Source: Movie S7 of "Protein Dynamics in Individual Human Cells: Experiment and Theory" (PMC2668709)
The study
The authors film living human H1299 non-small cell lung cancer cells for days, measure endogenously tagged proteins in single cells over time, and compare the measurements with simple models of transcription and translation.

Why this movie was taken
It is the transmitted light (phase contrast) channel for the clone in which one allele of ANLN (anillin, an actin-bundling protein) carries YFP as an internal exon. The cells also carry mCherry tags used for computer segmentation. Neither YFP nor mCherry is shown here; companion movies show the yellow channel and the overlay. Single greyscale panel, 20x objective, fibronectin-coated plate, incubated microscope; no drug is mentioned for this movie. No clock or scale bar is visible in the two frames supplied. The caption gives 46 h at one frame per 20 min, but the file has 275 frames, which would be about 91 h at that rate, so the true interval is uncertain.

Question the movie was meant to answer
How do individual cells of this clone look and behave during the recording, as a reference for following the tagged protein in each cell?

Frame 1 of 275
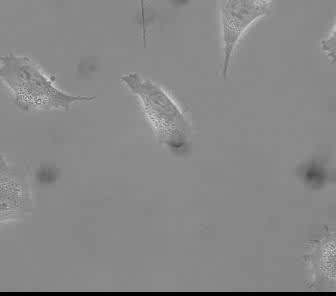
These H1299 lung cancer cells are in interphase, spread and polarised on fibronectin with ample room to migrate and divide. Integrins grip the matrix, actin polymerisation pushes the leading edge out, and myosin contraction pulls the rear in. The central cell is elongated, with a nucleus and probable nucleoli, and a granular cytoplasm packed to one side of it, probably vesicles and other organelles. Its narrow, ruffled end may be its front, but one frame cannot give direction. The neighbours to either side of it have long tapering processes, which look like tails still stuck to the substrate, and a cell at the field's edge has a ragged margin with fine spikes, probably filopodia or retraction fibres.

No cell in view is rounded up or pinched by a furrow, so none is visibly in mitosis. That matters for anillin: in other work on human cells it sits mostly in the nucleus during interphase, builds up toward G2 and mitosis, links actin, myosin and septins in the cytokinetic ring, and is degraded after division. The tagged protein is not shown here; phase contrast supplies the shape, movement and divisions against which each cell's anillin level can be read. With no drug mentioned, the recording should follow ordinary growth.

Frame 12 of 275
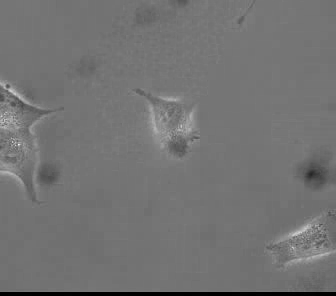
The central cell has lost its long axis and is changing polarity. The end I suggested might be its front first flattened into a thin sheet, in keeping with that reading, while a small ruffle appeared on its flank. Between frames 8 and 10 that sheet pulled in and the flank protrusion enlarged. The cell is now short and angular, with a thin process toward the old front, either a retraction fibre or a new extension. Competing Rac-driven protrusions and Rho-myosin contraction probably explain the switch. It never became a smooth sphere, so this is not mitotic rounding.

Of the two cells at the left edge, the lower spread toward the upper until their margins met; concave edges between their anchored tips suggest contractile tension. The upper cell's process trails its movement, supporting the tail reading. Another cell left the field dragging a thin, knobbed tail, and the ragged-edged one moved in and elongated. No division is visible.

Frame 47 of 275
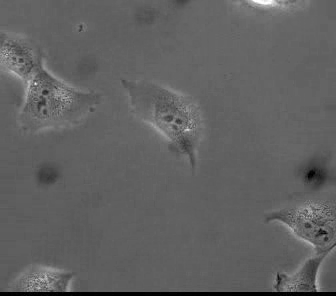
The lower cell of the left-edge pair has divided, the first division here, although partly outside the field. It withdrew its spread margin at frames 15–17, was a smooth, refractile sphere from 18 to 23 and ruffled at 24–25; by 28 two bodies lay apart, joined by a thin strand that could be a midbody bridge or a retraction fibre. The nearer daughter flattened against the upper cell by frame 32, with nucleoli visible again, so adhesion and nuclear reassembly had resumed.

The central cell is patrolling rather than travelling: it reversed polarity again and ended near where it began. Through frame 35 it led with a thin lamella at the end away from the left-hand pair, while the opposite process lengthened with its tip nearly fixed. That favours an anchored tail over the new extension I allowed. By frame 41 this tail had shortened and a ruffle had erupted beside it; now a broad sheet spreads there and the former front has narrowed to a tail. Local Rac reactivation and a shift of myosin contraction probably drove the switch. Its nucleoli remain distinct, as in its lower-right neighbour, which fits interphase.

A thick, refractile cell now sits at the upper edge, too cropped to tell mitosis from contraction.

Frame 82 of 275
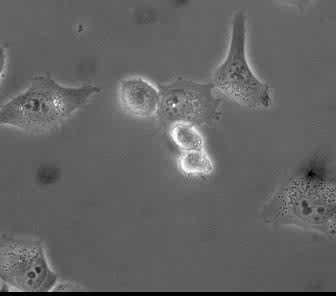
The central cell has divided, the first division seen whole here. Its sheet facing the left-hand pair narrowed to a tail by frame 59 as the opposite end ruffled, so the polarity switch I described did not last. By frame 76 it was thick and refractile, with nucleoli hard to make out, consistent with mitotic entry; it was round by 77, stayed so through 80 and was cleft by 81. Now two small, rounded daughters sit at its place, aligned along its former long axis. Retraction fibres and cell shape probably oriented the spindle.

An actomyosin ring, scaffolded by anillin in other human cells, probably cut the furrow; phase contrast cannot show whether abscission is complete. The six-frame window, about one or two hours depending on the true interval, suits mitosis.

A cell from the upper edge crawled in and touched the mother before division; its tether to the left-hand cell has since released. The rounded neighbour on its other side, which came in from above already domed, may be entering mitosis or merely contracted.

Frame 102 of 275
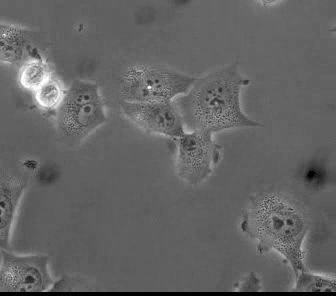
The left-hand cell has divided while the central cell's daughters return to interphase. It drew in by frame 89, became a smooth, refractile sphere by frame 98 and was two round daughters at 102, one frame after a sphere, each with a dense band that is probably condensed chromatin. Cortical myosin tension and osmotic pressure probably drove the rounding. This pair lies oblique, by more than 45°, to the mother's earlier long axis, so cell shape alone did not predict division direction here.

The earlier daughters began protruding outward by frame 85 and flattened by frame 92, as adhesion and actin protrusion resumed. Nucleoli are distinct again in the upper one, consistent with nuclear reassembly.

The rounded neighbour respread without dividing, favouring contraction over mitosis. A line lies between its nucleoli, and the companion anillin channel of the same field resolves two separate nuclei, so it is probably binucleate; failed cytokinesis could have caused this but was not seen. Another cell, which crawled in from above to the cluster's far side, retracted its anchored tail, then broadened.

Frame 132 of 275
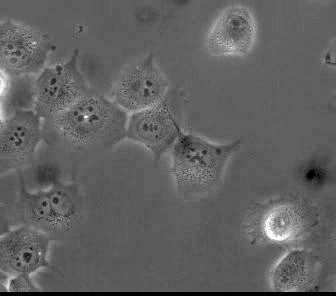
The left-hand pair of daughters has returned to interphase, respreading faster than it moved apart. Both were flattening by frame 107 and had spread by frame 117, as adhesion and actin protrusion resumed; distinct nucleoli now fit completed nuclear reassembly. A cell leaving the central cluster has crawled up to the upper daughter. The cluster also rearranges: cells keep changing neighbours while touching, suggesting contacts loose enough to slide and reform.

The probably binucleate cell crawled away from these daughters, with most of its granular cytoplasm on the leading side of its nuclear region. The line between its nucleoli persists through the migration, as expected of two nuclei rather than a passing fold.

The large cell nearest the lower right lost its tapering tail and thickened by frame 107, partly flattened by frame 122, then domed up again. Its lasting spread fringe shows that it has not completed mitotic rounding. Slow thickening ahead of mitosis and sustained contraction both remain possible; no furrow is visible.

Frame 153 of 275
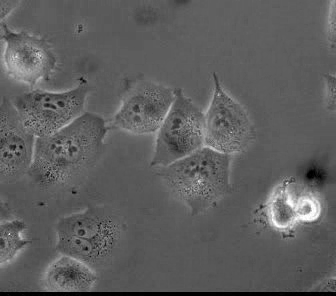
The large lower-right cell has divided. It withdrew its spread fringe by frame 143 and stayed a smooth, refractile sphere through frame 149, leaving thin retraction fibres, as expected of cortical myosin tension and osmotic swelling in mitosis; one frame later it was two equal round daughters. It had stood thickened for over thirty frames before rounding, so a domed body marks neither mitosis nor its start. By frame 153 the daughters have drawn back together with unequal outlines, and ruffles or blebs surround the larger, probably as cortical tension falls and the margin begins to reattach.

A thick cell from above crawled to the central group behind a ruffled front. After contact by frame 149 that ruffle disappeared and the cell flattened, its tail still behind it, perhaps through contact inhibition. The central group has meanwhile parted from the left-hand cells, except for a thin bridge.

The line between nucleoli now separates two oval outlines in the migrating cell, strengthening the binucleate reading. The upper-left cell has just thickened, through contraction or possible mitotic entry.

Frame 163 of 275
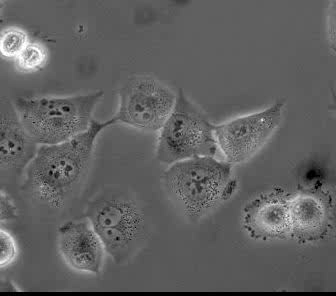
The upper-left cell's thickening was mitotic entry. It drew in its ragged margin, leaving retraction fibres, was a smooth sphere from frame 158 through 162, and at 163 is two round, refractile daughters. Each contains coarse texture that is probably still-condensed chromatin. Cortical actomyosin tension probably drove the rounding, and a contractile ring then cut the cell within one frame.

The lower-right daughters evened out by frame 155 and then put out a ruffled skirt. Both remain domed thirteen frames after the split, so adhesion and protrusion are resuming at the margin before the cell bodies flatten. Whether abscission is complete cannot be seen.

The right-hand cell of the cluster turned. A flank ruffle appeared at frame 156, its old tail retracted by frame 160, and it then elongated away from its neighbours, probably through local Rac activity and rear contraction. At the lower-left edge, a cropped cell has just rounded, possibly entering mitosis.

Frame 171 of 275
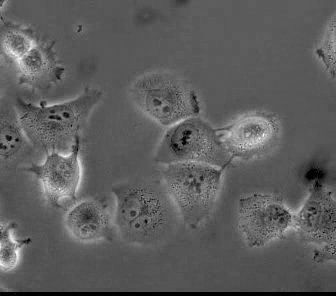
The mechanical link between the left-hand group and the central cluster has broken. The tethered left-hand cell let go between frames 168 and 170, probably when adhesion failed under myosin tension. It then thickened and shrank to a body held by tapering retraction processes, while its former partner, the top cell of the cluster, moved away with a new flank ruffle. The left-hand cell's nucleoli have become indistinct, so mitotic entry is possible, but recoil alone could thicken it enough to hide them.

The cluster's right-hand cell reversed its elongation and domed up by frame 170, leaving thin strands to its neighbour. It too may be rounding for mitosis.

The lower-right daughters' bodies flattened abruptly around frame 166, then crawled apart, leaving a narrow connection; abscission remains unresolved. The upper-left daughters are following, with spiky protrusions from frame 166 as their domes lower. The cropped lower-left sphere lost its smooth outline by frame 170 and now looks two-lobed and ruffled, probably from division, though respreading without it is possible.

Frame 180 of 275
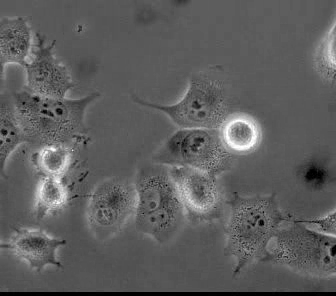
The left-hand cell's thickening was mitotic entry, so I drop recoil alone as its cause. It became a smooth sphere by frame 173, leaving retraction fibres, and split between frames 175 and 177. Each round daughter then held a dense band across the division axis, probably anaphase or telophase chromatin. By frame 179 they were ruffling or blebbing irregularly, probably as cortical tension fell and adhesion resumed.

The cluster's right-hand cell rounded more slowly, losing its spread skirt by frame 177. It remains a smooth sphere, probably mitotic, without a furrow. The bottom cluster cell has just thickened; mitotic entry or contraction could explain this.

The upper-left daughters have flattened, and nucleoli are visible again in the upper one. The lower-right daughters' connection has stretched into a thin strand as they separate, but abscission remains unproven. The lower-left cell respread and, at frame 180, trails a thin strand toward the field's edge, probably a link to a sister out of view. Its anillin, seen in the companion yellow channel, left the nucleus while it was round and returned as it respread, so it went through mitosis. The cluster's top cell advances from a fixed tail tip, showing persistent rear adhesion.

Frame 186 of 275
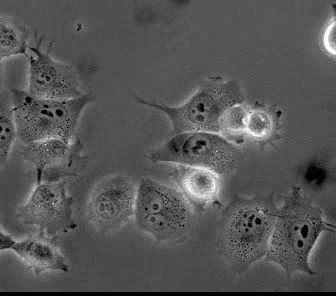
The cluster's right-hand cell has divided, confirming that its slow rounding was mitotic entry. After at least four frames as a sphere it split within one, between frames 180 and 181, as expected of a contractile ring closing much faster than the cell rounds. Irregular protrusions broke out by frame 183, probably as cortical tension relaxed. The daughters are exiting out of step: the inner one has flattened against its neighbours while the outer remains domed above a ruffled fringe.

The left-hand daughters have flattened, and nucleoli are visible in the lower one, consistent with nuclear reassembly. A dark, tapering process links them, either a midbody bridge or a residual tail, so abscission is unproven.

The bottom cluster cell keeps doming and its nuclear detail has faded. Mitotic entry is now likelier, though it retains a spread sheet. At the right edge, a cropped cell has rounded smoothly and may also be mitotic. A cell with large nucleoli crawled in against the lower-right cell.

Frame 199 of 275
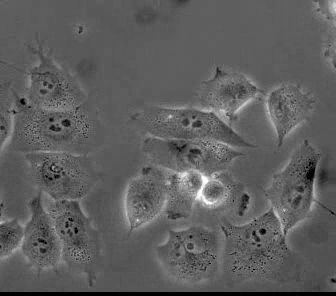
The bottom cluster cell has divided, settling its doming as mitotic entry: it withdrew its sheet to become a smooth sphere by frame 188, stayed so through 191 and was two round daughters at 192, probably cut by the anillin-scaffolded ring. The daughters stayed domed for several frames; ruffled sheets now spread outward from both sides while the bodies remain thick, so margin adhesion again precedes flattening. The cropped right-edge sphere became two-lobed at frame 191, then ragged, so it probably divided too.

The cluster's right-hand daughters had flattened by frame 190 and then crawled away from the cluster. The bright cleft between them has opened, though a thin remaining connection is possible. The left-hand daughters also spread, with nucleoli now clear in both, and their dark link is no longer distinct.

The cell beside the binucleate one first ruffled away from the cluster, then reversed by frame 193 and crawled into it, probably by local Rac reactivation. The large-nucleolated cell pulled away behind a ruffle, still tethered at its rear. The binucleate cell keeps two nuclear outlines.

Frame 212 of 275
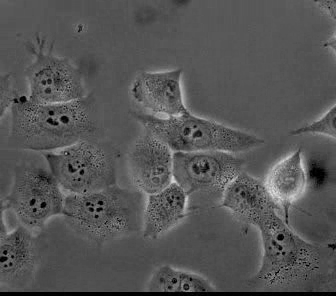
The newest daughters leave mitosis and pull apart, while older sisters lose their last visible link. The bottom cluster pair flattened by frame 201, and a gap opened between them by frame 203, crossed by a dark strand that thinned as the outer daughter crawled away. It could be a midbody bridge or retraction fibre, so abscission remains unproven. Nucleoli are visible in both, consistent with nuclear reassembly.

The cluster's right-hand daughters were indeed still joined by a strand; it disappeared between frames 203 and 205 as they moved in opposite directions, probably pulled apart by traction. The outer one is now leaving the field, trailing a tail.

The teardrop-shaped cell beside the cluster domed at frames 201–203, then flattened without dividing, favouring contraction. The large-nucleolated cell, now at the cluster's right, retracted gradually, then thickened sharply by frame 212, its nucleoli indistinct: possible mitotic entry, though tapered processes remain.

The left-hand group has spread back to the cluster, restoring contact. The binucleate cell keeps both nuclei as it crawls out of view.

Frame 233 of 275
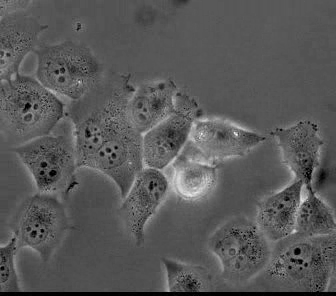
The large-nucleolated cell at the cluster's right has divided, confirming mitotic entry: it was a smooth sphere by frame 215, two refractile daughters at 218, and the daughters were ruffling by 221. They have now spread and pulled apart, the upper fanning outward from a narrow connection that could be a midbody bridge or ordinary contact.

Two touching neighbours may be next; both are daughters of the central cell's division at frame 81. The inner one's nucleoli faded gradually before it drew in and rounded sharply between frames 229 and 233, favouring mitotic entry. The tapered sister above also thickened and lost nucleolar contrast, but its pointed end remains, so contraction is possible.

The two left-hand sisters from the division at frames 175–177 have lost their border. A clear line separated them through frame 225, faded at 226 and was gone by 227–228; they now appear to share one broad cytoplasm, and their nuclei have moved side by side. Since they are sisters once joined by a dark link, late regression of an unsevered bridge is plausible. Overlapping thin margins or fusion remain possible without a membrane marker.

The binucleate cell did not leave for good: it crawled back in, touched the cluster around frame 226, then moved on to the lower-right daughter.

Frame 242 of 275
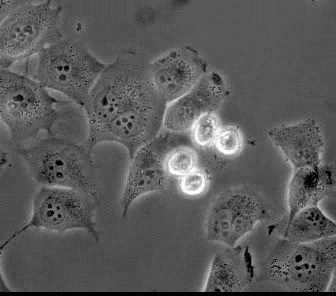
Both sisters were entering mitosis, so contraction alone no longer explains the upper one. The inner cell was a refractile sphere by frame 235; the upper kept its pointed end until about frame 237, then withdrew it to complete rounding. Despite this staggered entry, both stayed spherical until frame 241 and had split by 242. Anaphase onset waits for spindle attachment, so different times in mitosis can still end together. Shared ancestry is the likeliest reason for the match: these are the two daughters of the central cell's cleavage at frame 81, so each took 161 frames to divide again. In other cultured cells, sister cycle lengths are strongly correlated (r = 0.85 in leukaemia cells, PMC6303304), though an exact match owes something to chance.

That cycle would be about 27 h at 10 min per frame and 54 h at 20 min. Other clones of this tagged cell library average 21 ± 4 h (PMC3492413), so the shorter interval fits better.

Contractile rings, probably scaffolded by anillin, must have cut both within one frame. The upper pair lies roughly along the mother's old long axis, as expected if retraction fibres guided the spindle.

The teardrop-shaped cell has spread into space beside the new daughters, probably through Rac-driven protrusion. The left-hand pair still shows no boundary between its two nuclei and moves as one sheet; this weakens, but does not exclude, simple overlap. The binucleate cell crawled off the lower-right daughter and met one from the lower edge.

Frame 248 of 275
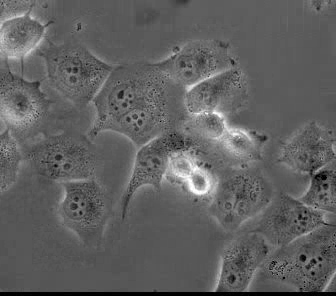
The two pairs of daughters divided together but are leaving mitosis at different speeds, so shared timing at cleavage did not carry over into respreading. The upper pair ruffled by frame 244, formed a broad skirt and is now flattening, probably as cortical tension falls and adhesion resumes. The lower pair also put out ruffles, yet its bodies drew into compact, refractile domes at frames 246–247; only the inner daughter is beginning to flatten. Crowding or uneven tension could explain the lag. Abscission is unresolved in both.

The upper-left cell withdrew its margin at frames 247–248, leaving retraction fibres, while its nucleoli faded. The cell below it has thickened too. Both may be entering mitosis, though contraction remains possible.

The lowest left-hand cell lost its long tail between frames 246 and 247, probably as rear adhesion failed, and then extended away from its neighbour. The binucleate cell has crawled up to the new daughters. The neighbouring sheet with two nuclei still shows no internal boundary, further weakening simple overlap.

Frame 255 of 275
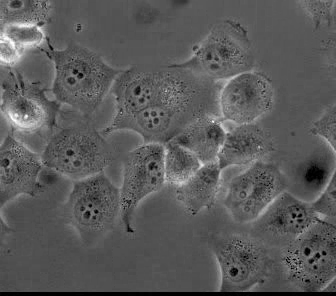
The two lagging pairs have caught up, and all four daughters are now spread and packed into a small mosaic. The upper pair flattened progressively, while the outer lower daughter stayed a compact dome through frame 250, then collapsed between frames 250 and 252. The lag was therefore a brief delay in respreading, probably of cortical relaxation. The daughters now meet at straight, angular borders; nucleoli are not yet clear, so nuclear reassembly may be incomplete.

The upper-left cell's thickening was mitotic entry: it was a smooth sphere by frame 249 and two refractile lobes by 253, now lengthening as they begin to respread. The cell below has condensed into a bright dome amid retraction fibres, making mitosis likelier, without a furrow. The cell above the new daughters has also become round with faint nucleoli: early mitosis or crowding.

In the sheet with two nuclei, granules have gathered into one patch beside both, perhaps a shared organelle centre, favouring a common cytoplasm. The top cell crawls away behind ruffles, its rear still tethered.

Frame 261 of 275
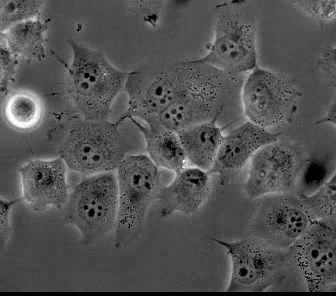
The cell below the upper-left daughters has completed mitotic rounding, so contraction alone no longer explains its dome. It withdrew its last sheet by frame 257, leaving retraction fibres on the matrix, and has stayed a smooth sphere from frame 258 without a furrow. This pause probably covers chromosome attachment and alignment, under cortical myosin tension and osmotic pressure. The upper-left daughters stayed refractile until about frame 259, then flattened behind ragged, spiky margins as adhesion resumed.

The four packed daughters now show dark, irregular nucleoli, consistent with nuclear reassembly. They are elongating as their mosaic loosens: one sends a tapering process away from the group, and gaps open beside the shared corner, probably under traction.

The round cell above them put out an outer ruffle by frame 257 and became angular, favouring crowding or contraction over early mitosis. The sheet with two nuclei keeps one granule patch and no visible boundary, so its shared-cytoplasm reading stands but remains unproven.

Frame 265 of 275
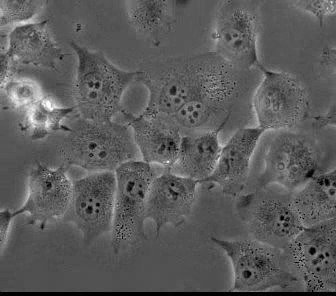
The left-hand sphere was indeed mitotic: after at least four frames as a smooth ball, the cell split within one frame, by 262, as expected of a fast contractile ring, probably scaffolded by anillin. Both daughters stayed round and refractile through frame 263. Their exit is out of step: the daughter nearer the group broadened and put out a stubby protrusion by 264, then several spiky ones by 265, while its sister remains mostly domed. The first protrusion met a remnant visible beside the mother, so old adhesion sites or retraction fibres may favour re-attachment there. Abscission cannot be judged.

The four packed daughters have kept spreading, and their tight shared corner has opened into a looser arc. The tapering process I described has broadened into its cell's body, so it was probably an advancing protrusion. Their nucleoli remain irregular, suggesting that nuclear reorganisation continues.

The sheet with two nuclei extends a broad, thin margin toward the top cell, still with one granule patch and no visible internal boundary.

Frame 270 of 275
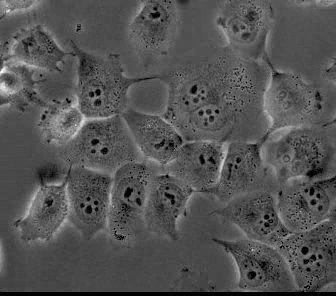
The newest daughters are separating while finishing mitotic exit, and no new division begins. The inner daughter lowered its dome from frame 267 and wedged against two interphase neighbours, forming a sharp angular border by 269, while small ruffles persist on its free margin. Its lagging sister moved outward and formed a ragged skirt, and a gap opened between them; this probably reflects falling cortical tension and renewed adhesion. A beaded strand joined the inner daughter to the lower-left cell at frames 267–268, then vanished, perhaps a retraction fibre or filopodium.

The sheet with two nuclei crawled away from its left-hand neighbour, thinning their upper contact to a tether across a widening gap. Its granules remain on one side but have loosened, so their clustering is weaker evidence for a shared organelle centre; no internal boundary is visible.

The four packed daughters now have sharper nucleoli, supporting continued nuclear reorganisation. The cell above crawls inward behind a broad, thin margin.

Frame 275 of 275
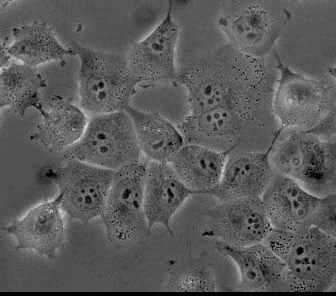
The top cell has crawled in and closed the gap between the left-hand group and the sheet with two nuclei. It advanced behind its thin margin through frame 272, then its rear narrowed to a taut tail from 273, as expected of Rac-driven protrusion ahead of an adhesive, myosin-tensed rear. Its front took over the position of the old tether, whose strand had disappeared by 275, leaving a cell-free space enclosed by neighbours.

Mitotic exit is nearly finished in the newest daughters. The outer one lost its dome within one frame, by 271; the inner one briefly re-domed at 272–273, then flattened, so its spreading was not one-way. Nucleoli are not yet clear in either.

No cell divided. The right-hand cell with ring-like nucleoli thickened as those rings faded by 275, and the lower-left cell contracted onto spiky processes; mitotic entry or contraction remains open for both. The sheet still shows two nuclei and no internal boundary, so shared cytoplasm remains likely but unproven as the recording ends.

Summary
H1299 cells cycle between adhesive migration on fibronectin and weakly attached, rounded mitosis. In interphase, competing protrusion and contraction, probably governed by Rac and Rho-myosin, repeatedly reversed the cells' polarity (frames 10, 41 and 59). Cells approaching division withdrew their margins, lost clear nucleoli and became smooth, refractile spheres on retraction fibres. Cleavage then appeared within one or two frames, probably by an actomyosin ring scaffolded by anillin. Daughters ruffled, flattened and usually recovered nucleoli.

The first division, at frames 23–28, was partly outside the field; the first seen whole cleaved at frame 81. In all, twelve divisions are in view and three more were cropped at the edges (frames about 24, 170 and 191), most of them from frame 150 on. Division and immigration turned a sparse field into a loose mosaic by frame 275. Neighbours kept sliding, parting and rejoining, so contacts stayed labile. One cell stood thickened for over thirty frames before rounding, and other domed cells flattened without dividing, so thickening alone did not establish mitosis. No death was clearly seen.

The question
The movie answers the question clearly for appearance and behaviour, but only partly as a reference for each cell. Interphase cells are spread, motile and nucleolated (frames 1 and 132). Mitotic rounding, cleavage and respreading are repeatedly visible (frames 76–92, 158–166, 180–190 and 235–255), so the tagged clone can grow and divide. Without an untagged control, normal division rates cannot be judged.

One full cycle can be timed: both daughters of the cleavage at frame 81 divided at frame 242, 161 frames later. That is about 27 h at 10 min per frame and 54 h at 20 min. Other clones of this library average 21 ± 4 h (PMC3492413), and 275 frames at 10 min span the stated 46 h, so 10 min is the likelier interval.

Phase contrast does not show anillin, but the companion yellow movie matches this one frame for frame, so these events can align its traces. There anillin is nuclear in interphase, leaves the nucleus in the rounded cell, marks the division plane and is dim in daughters, then rises before the next division. Overlapping margins, cropped cells and traffic across the field's edge break some lineages, and abscission is unresolved.

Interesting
1. Two neighbours lost their visible border at frames 226–228, then moved as one sheet with two nuclei until frame 275. They are sisters from the division at frames 175–177 and had been joined by a dark link at 186, so late regression of an unsevered bridge is a good candidate; fusion or persistent overlap remains possible. I have moderate confidence in shared cytoplasm and less in its cause. A membrane or midbody marker and a photoactivated cytosolic protein would test it.

2. A probably binucleate cell kept two nuclear outlines while migrating (frames 132–199, and again after re-entering) and was not seen dividing while tracked. In the companion anillin channel it has two nuclei at frame 99; their signal falls from well above background at 78 to close to it by about 160 and stays low to the end, as expected of a cell that is not advancing toward mitosis. Failed cytokinesis could have produced it. I am confident of two nuclei, but not of their origin or of a lasting arrest. DNA-synthesis labelling, p21 staining and comparison with the untagged parent would test arrest and any effect of the tag.

3. Two touching sisters, born at frame 81, rounded at different times yet cleaved together by frame 242, and their daughters respread at different rates. Inherited cell-cycle state is the likeliest cause of the match: sister cycles correlate strongly in leukaemia cells (PMC6303304). One pair cannot exclude local signals or chance, and crowding could explain the uneven respreading. More sister pairs, compared with random touching pairs and on micropatterned spacing, would separate these.

